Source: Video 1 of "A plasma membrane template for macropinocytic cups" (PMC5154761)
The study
The authors use live 3D microscopy of Dictyostelium discoideum amoebae to ask how cells organise actin to build macropinocytic cups, the cup-shaped extensions of the plasma membrane (also called circular ruffles) that take up fluid into large vesicles.

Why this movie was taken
It belongs to the opening description of large F-actin structures in growing cells. It shows a vegetative cell of the axenic laboratory strain Ax2, which lacks the RasGAP NF1 and feeds from liquid medium; no treatment is stated. The only marker is LimEΔcoil, a fluorescent reporter of F-actin, shown in greyscale (brighter means more reporter). Imaging is by lattice light sheet, deconvolved. Each panel is a maximum intensity projection of the same cell from a perpendicular direction: front (upper left), top (lower left) and side (lower right); panel names and text are overlaid at the start. The clock, upper right, is min:sec and runs from 00:00 to 03:25 over 173 frames. No scale bar is visible in the first or last frame.

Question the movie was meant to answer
How do macropinocytic cups originate, and how do the F-actin structures change over time?

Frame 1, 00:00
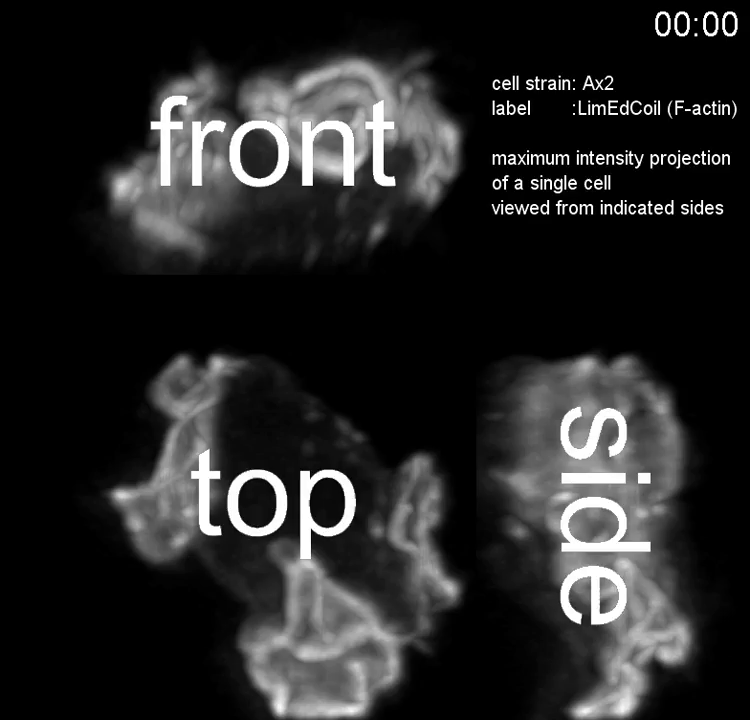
This vegetative Ax2 amoeba feeds by macropinocytosis: it raises a sheet of plasma membrane, supported by polymerising actin, into a cup whose rim closes to trap a large vesicle of medium. In other work, cup interiors carry active Ras and PIP3, with SCAR/WAVE and Arp2/3 driving branched actin assembly mostly at the rim. Ax2 lacks the RasGAP NF1, which normally restrains Ras, so its cups are large and frequent. LimEΔcoil reports only F-actin here, so signalling and fluid uptake are not seen directly. The movie asks where such cups come from and what becomes of them.

The cell is already busy at the start. Its F-actin is concentrated in about three separate ruffle systems around the periphery, while the cell body between them is dark, with only a thin cortex and scattered small puncta. In the front view one structure has a bright, curved rim around a dimmer hollow, as expected of an open cup, held on the upper part of the cell. From the top, the ruffles at that end form folded walls around pockets, and those on the two flanks are crumpled sheets. Faint short streaks lower down may be actin at the substrate. One frame cannot tell which structures are growing, closing or collapsing.

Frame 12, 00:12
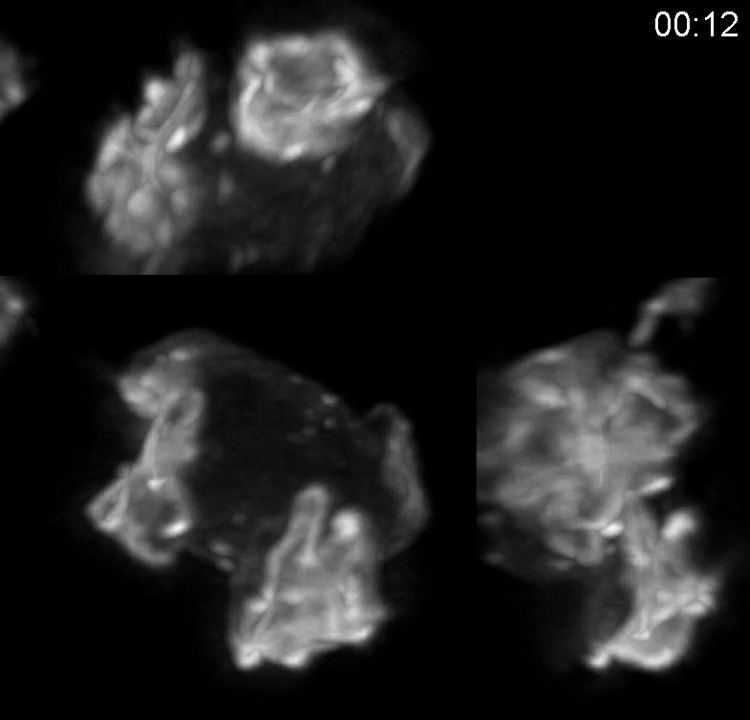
The cell is remodelling its ruffles within seconds, and they do not all share one fate. In the front view the large cup keeps its bright F-actin ring, but the ring becomes angular and its walls thicken, especially along the lower side, so the dim hollow shrinks toward the upper edge. This fits a cup whose rim is drawing inward, although a projection could also show walls folding over one another; no sealed vesicle is visible. From the top, the same ruffle system becomes more compact, and a bright F-actin knot appears by 00:12 at its inner end, beside a persistent finger-like fold. This is probably local contraction or new assembly.

The ruffle on the nearer flank loses its sharp double edge and fades to a thin, smooth sheet, so its actin is probably disassembling faster than it is replaced. On the opposite flank, part of the ruffle rounds into a small ring with a bright spot, possibly a smaller cup. Actin outside the cell's outline, appearing from about 00:06, probably belongs to a neighbour.

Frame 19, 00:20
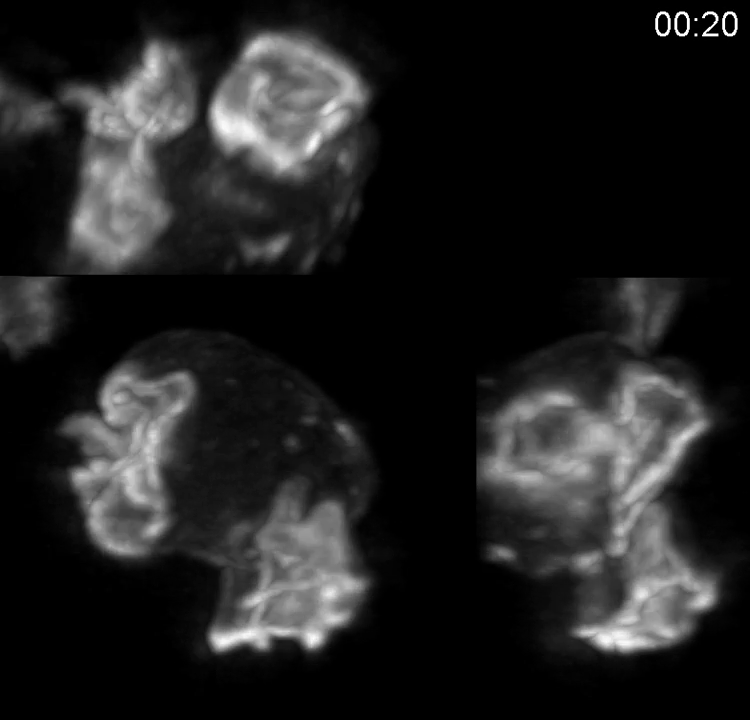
The cell is now concentrating F-actin at the cup rims. The large cup has not closed. By 00:20 its mouth is again broad and polygonal, with folds inside, so the inward drawing I suggested earlier was probably a passing fold. From above, actin sharpens into a bright band along the cup's outer lip, while the inner knot fades by about 00:18 and the finger-like fold dims. Assembly is probably continuing at the lip as the base loses filaments, though inward folding could also thicken the rim.

On the opposite flank, the crumpled ruffle resolves into two cup-like structures joined at a narrow waist. From the side, one outlines an elongated hollow higher up and the other a rounder ring nearer the substrate. One ruffle may have split, or two neighbours may be abutting.

The fading sheet on the nearer flank is absorbed into the cell outline by about 00:18, leaving small puncta, so this ruffle regressed without visibly forming a vesicle. Its loss also clears the side view.

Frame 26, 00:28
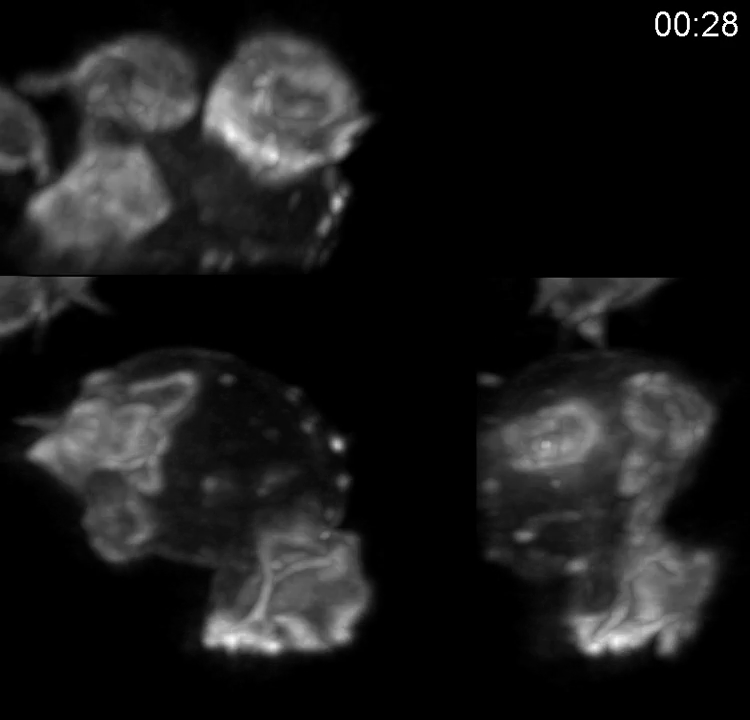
The cell is separating the two cups on its far flank and dividing the upper one further. In the front view, a bright F-actin spot flashes at their shared waist at about 00:22, and by 00:25 a dark gap divides them, so they now behave as independent structures. Whether they began as one ruffle is still unclear. The cup nearer the substrate pushes outward to a point while its ring, seen from the side, contracts to a small oval. The elongated hollow of the upper cup pinches along its middle, leaving a rounded compartment higher up, a small loop beside it, and a separate ring on the side facing the large cup, which becomes circular and starts to dim by 00:28. In other work, lobed cups can release several macropinosomes almost together (PMC7614961), so these may be early closures. Collapse of the walls is also possible, and no sealed vesicle is visible.

The large cup remains open. It becomes rounder, with a thick, actin-rich lip around a smaller hollow, while the finger-like fold at its base shrinks away.

The cell margin away from the far-flank cups draws inward and its puncta brighten from about 00:25. These may be endocytic sites or cortical foci during retraction.

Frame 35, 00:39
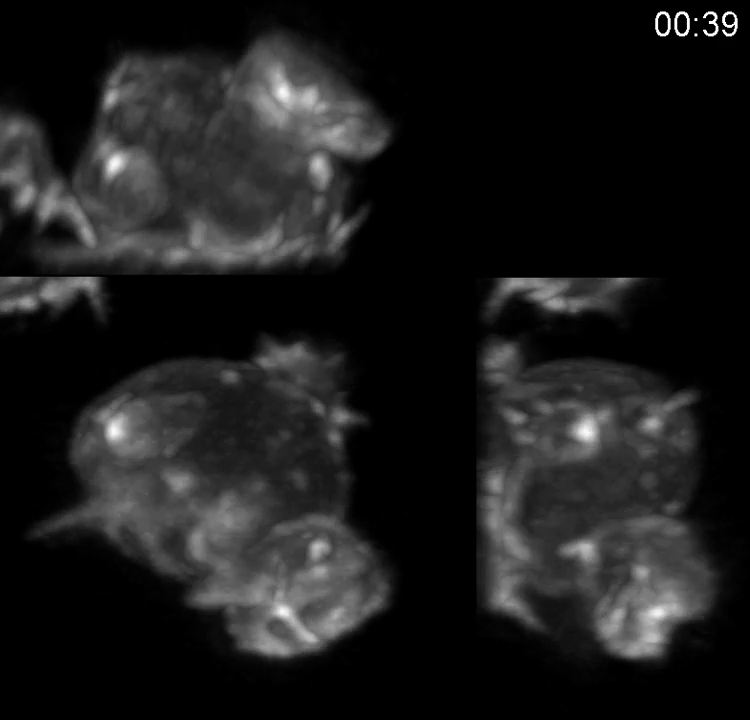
The cell appears to be internalising parts of its far-flank cups. In the cup nearer the substrate, the F-actin-lined wall is distinct from the pointed outer membrane by 00:32, and by 00:34 it forms a rounded compartment inside the dim cell outline. The lining then fades while a bright cap grows on its outward side from about 00:36. This favours closure over collapse: the cap may mark the sealed lips, or local assembly pushing a new macropinosome inward, while its coat disassembles. The upper cup's rounded compartment also keeps its outline inside the margin as its coat dims, and its small ring fades in place by about 00:33, so further small uptakes are possible. Fusion of the lips is not resolved in any of them.

The large cup is now narrowing at its mouth: bright folds converge around 00:34, and by 00:39 the open hollow is gone from the front view, although tilting could hide it.

A dense F-actin patch appears on the substrate at about 00:32, right beside the far-flank compartment and joined to its wall in the side view, then spreads under the body as a continuous sheet. This looks more like a ventral actin wave arising next to the cup than scattered adhesion sites; other work regards such basal waves as frustrated macropinosomes (PMC7614961). A spiky ruffle emerges by 00:39 at the margin that had been drawing in.

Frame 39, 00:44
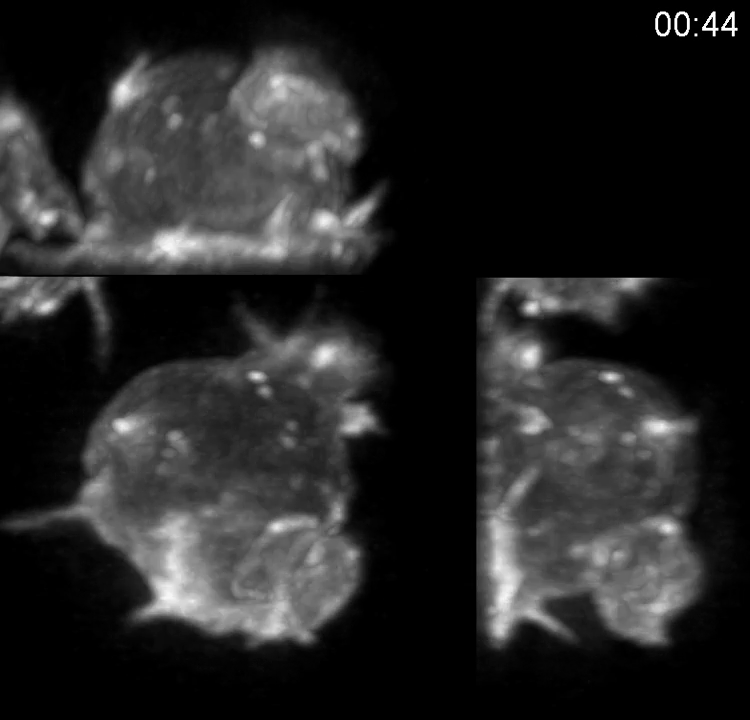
The cell is dismantling actin around its far-flank compartment while spreading a new F-actin sheet along the substrate. The compartment's lining fades steadily and its cap shrinks to a small spot by 00:44, as expected of a newly internalised macropinosome losing its coat. Without a fluid marker, though, its persistence as a vesicle cannot be confirmed.

The large cup draws back into a rounder lobe. Its bright converging folds disperse from about 00:43, leaving dim, thin-walled outlines that could be one or two enclosed compartments. This suits closure followed by coat loss, but a cup collapsing into folds would look similar.

Below it, F-actin thickens into a broad basal sheet with pointed edges, probably Arp2/3-driven spreading of the ventral patch. A small ring with a dark centre within this region, clearest at 00:42, is obscured by 00:44; it may be a small cup or a gap filling in. The opposite ruffle extends thin, filopodium-like spikes. The cell body and its puncta look brighter, but each frame's contrast seems to be rescaled as the cups dim, so this says nothing about endocytic activity.

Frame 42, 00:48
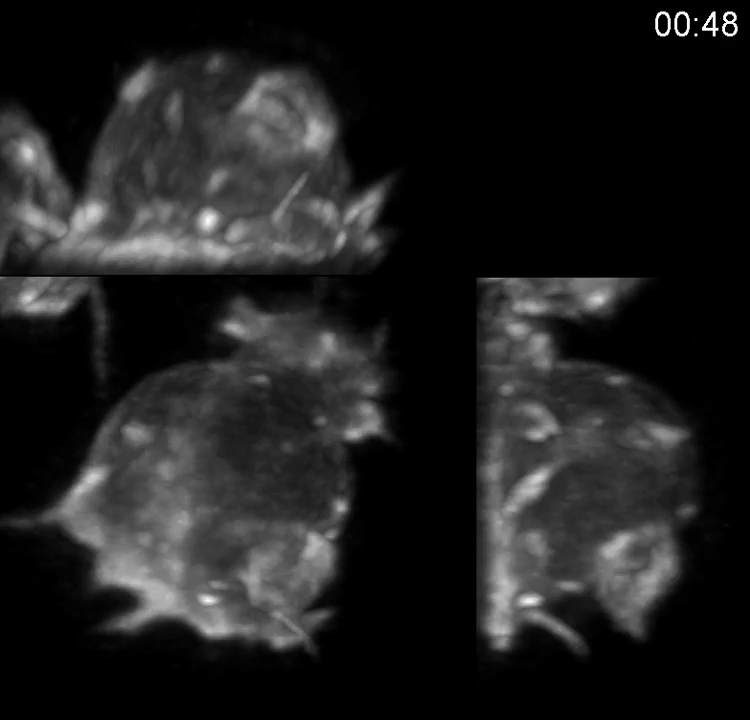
The cell is shrinking its large cup into a compact F-actin structure. The thin-walled outlines, which had looked like one or two enclosed compartments, crumple together by 00:46, and the lobe sinks toward the body. At 00:48 it is a small teardrop with bright walls around a narrow hollow. This weakens my suggestion of closure followed by coat loss, because F-actin persists on the walls as the whole structure shrinks. Partial collapse, or constriction around a smaller remaining cavity, now seems more likely, but closure is not excluded.

At the substrate, the dense streak of F-actin breaks up while dimmer, patchy actin spreads further under the body and toward the far flank, where the margin advances to a point with a bright edge. Assembly is probably shifting position within the ventral cortex, as in a travelling actin wave, though the wave is unproven. The opposite spiky ruffle broadens into an irregular sheet, suggesting branched assembly between or beside its spikes. Body puncta dim only together with the rest of the cell at 00:48, which is a change of display contrast and not evidence that endocytic patches are disappearing.

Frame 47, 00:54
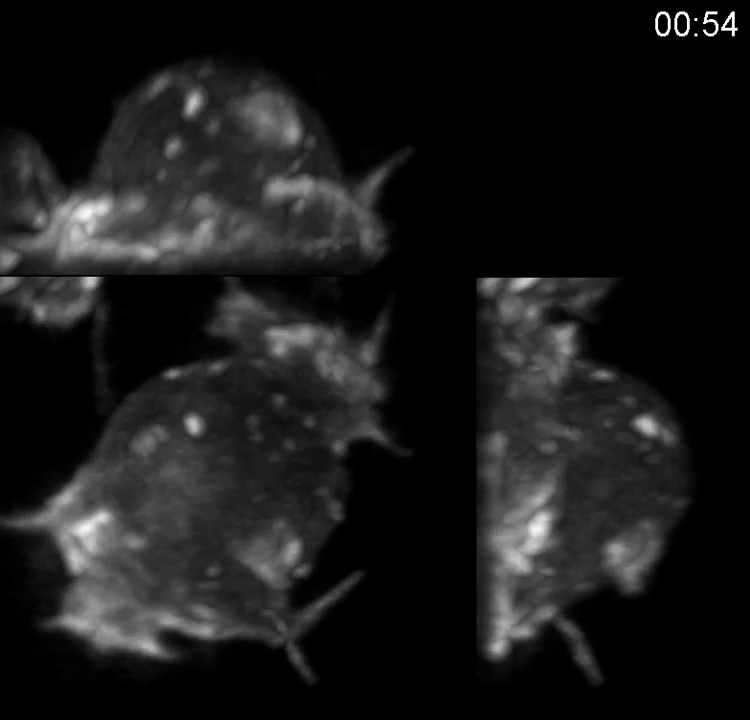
The cell is finishing off its large cup and moving actin assembly to two other sites. The cup keeps an F-actin-lined hollow until about 00:50, then fills in and shrinks to a small, fading patch by 00:54, seen from all three directions. This favours collapse and disassembly over uptake of a large vesicle, although a small one could have escaped notice.

On the far flank, a dense F-actin knot builds just inside the pointed margin from about 00:50, while the notch beside it fills into a broad, ragged sheet and the diffuse band under the body fades. Branched assembly has probably shifted outward to this edge. The opposite spiky ruffle gathers its actin into a raised, curved ridge by 00:52, perhaps an early cup wall, though no enclosed hollow is clear.

A filopodium lengthens beyond the old cup. On the upper surface, a bright punctum appears at 00:49 and persists as a basal one fades, consistent with short-lived endocytic patches.

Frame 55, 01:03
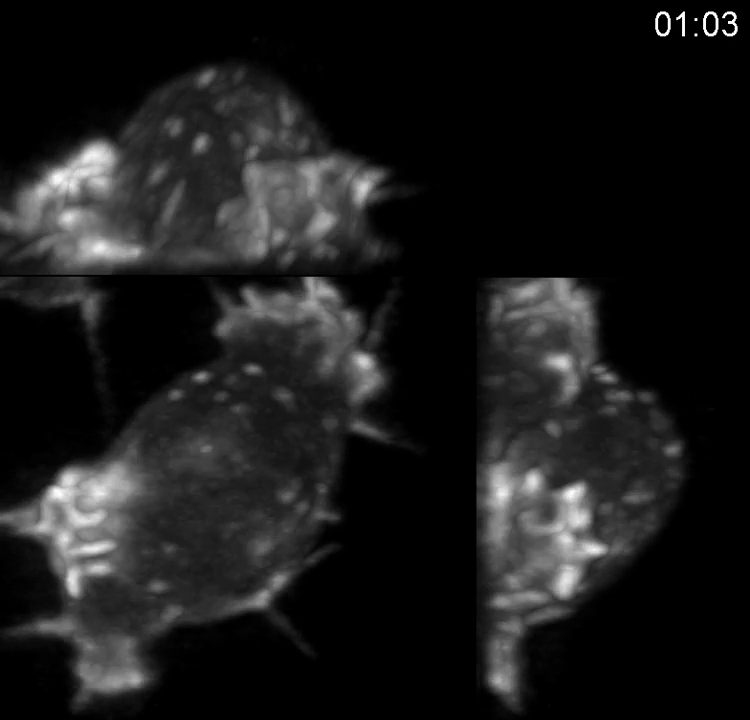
The cell is starting two new ruffle systems as the old cup disappears, so new cups seem to come from fresh assembly at the margin rather than from the collapsed one. On the far flank, the dense F-actin knot grows upward from the substrate, gently at first and then faster after about 00:58. By 01:03 it is a tall stack of bright folds, with walls around dark pockets in the side view. Arp2/3-driven branching is probably extending and buckling the membrane.

The opposite ridge becomes an upright sheet, with a bright upper edge by 00:58. By 01:02 its jagged lip has spread outward, leaving a dimmer hollow behind it. This strengthens the early cup-wall reading, though the hollow may not be enclosed all round.

The old cup's remnant breaks into small puncta and disperses by about 01:02. The ragged basal sheet narrows to a blunt, flat protrusion as its neighbouring edge withdraws, and one filopodium-like spike lifts from the substrate. The bright upper punctum fades by 00:57 while others appear, as expected of transient endocytic patches.

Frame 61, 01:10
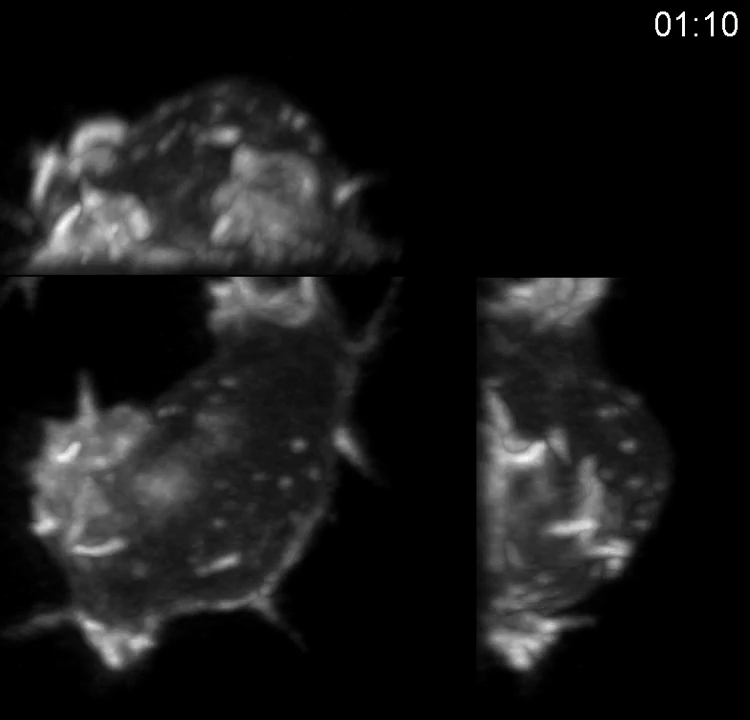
The cell is turning both new ruffles into cup-like forms, supporting an origin by fresh assembly at the margin. On the far flank, the stacked folds spread sideways from about 01:06 and their dense F-actin thins out. By 01:10 separate bright ridges frame a broad, dim hollow in the side view, with a curved upper wall and a lower ruffle that rises quickly after 01:07. Branched assembly has probably become confined to the edges while the middle clears, though the walls do not yet form a continuous rim.

At the opposite end, the jagged lip gathers into a curved wall with two projecting arms around a dim recess, cut off by the field edge, while the knot beside it fades.

A diffuse F-actin patch moves inward under the body from the far-flank ruffle and separates from it by about 01:09, strengthening the case for a travelling ventral wave. The blunt basal protrusion shortens and brightens into a compact ruffle. A row of surface puncta peaks near 01:06 and then dims.

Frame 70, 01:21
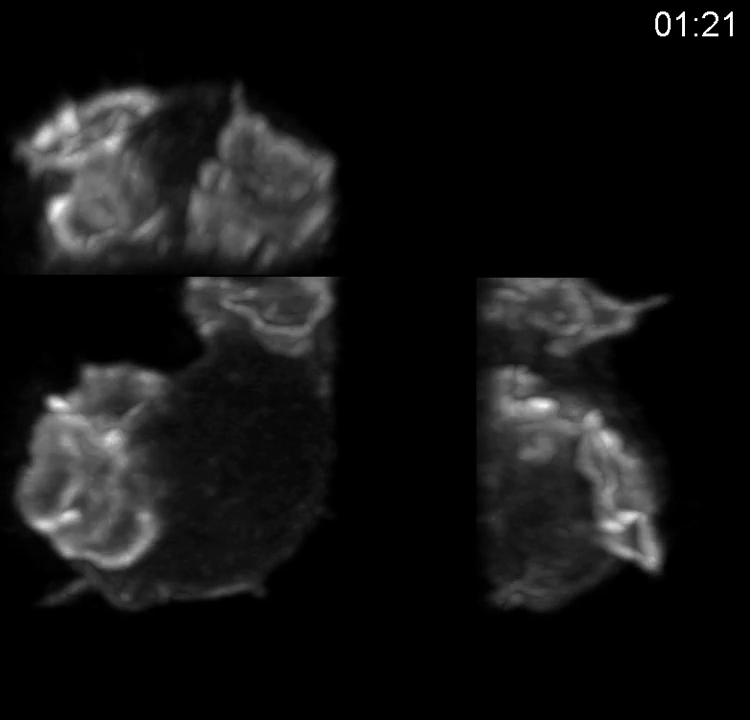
The cell is committing its F-actin to two large cup systems while its smaller actin structures shut down. On the far flank, the separate ridges join into more continuous lips between 01:13 and 01:20. An upper wall leans outward as a narrow, folded loop, and a lower one opens from a triangular to a rounded hollow edged by a bright, curved lip. A bright knot in the lower ruffle peaks near 01:14 and then disperses. Assembly has probably become confined to the rims, leaving dimmer cup interiors.

At the opposite end, the wall rises into a broad cup with a thin, scalloped lip and a spike at its crest from about 01:15. Neither cup has visibly closed.

The compact basal ruffle brightens at its tip, then withdraws by 01:20. The ventral patch fades by 01:18 without visibly seeding a cup, and the dorsal puncta nearly vanish. Competition for actin or Arp2/3 is possible, but the side margin is now clipped by the imaging field, so losses there are uncertain.

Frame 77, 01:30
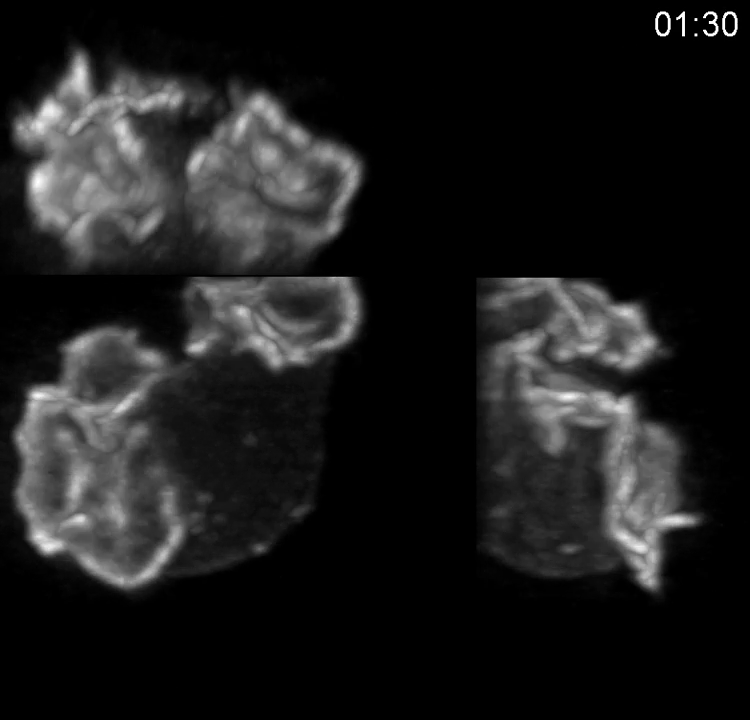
The cell is enlarging both cup systems, with F-actin still concentrated at their rims and neither cup visibly closed. On the far flank, seen from above, the lip advances over the body between about 01:24 and 01:30, forming a long, nearly continuous border around two dim hollows separated by a ridge. The neighbouring lobe swells into a thin-walled pocket, and their shared wall buckles inward from 01:25. Arp2/3-driven assembly is probably widening the rim, while interior ridges reflect folding or local assembly. A filopodium-like spike rises from the crest after 01:25.

At the opposite end, the lip thickens and spreads outward around a deepening recess, with folds appearing inside from 01:27, while its crest spike shortens.

The trailing margin loses its basal spike by about 01:24 and becomes smooth, perhaps because cortical tension is rounding it. Puncta reappear from 01:25 as the cups grow, weakening my earlier suggestion that cups suppress them through competition.

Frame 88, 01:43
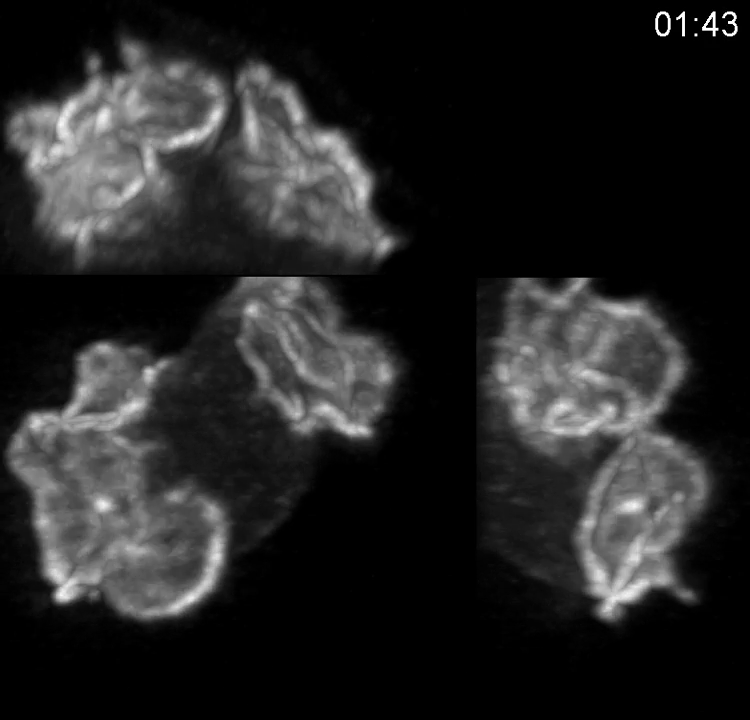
The cell is reshaping both cups by extending parts of their rims, and neither has visibly sealed. On the far flank, the lip that had advanced over the body swells into a rounded lobe, slowly until about 01:38 and then faster. By 01:43 it has a smooth F-actin crescent on its outer edge and a notch separating it from the rest of the cup. Assembly is probably strongest along this crescent, so one broad cup may be subdividing. The internal ridge reorganises into a compact knot, and the thin-walled neighbouring lobe shrinks.

At the opposite end, the cup spreads outward and down, its lip straightening and reaching a pointed contact near the substrate by 01:40. Seen from above, two roughly parallel walls now border a long, narrow trough. This could prepare for closure, but may simply be folding of an expanding sheet.

The crest spike shortens after 01:38. Puncta brighten near the trailing margin around 01:34–01:38, then fade, as expected of transient endocytic patches.

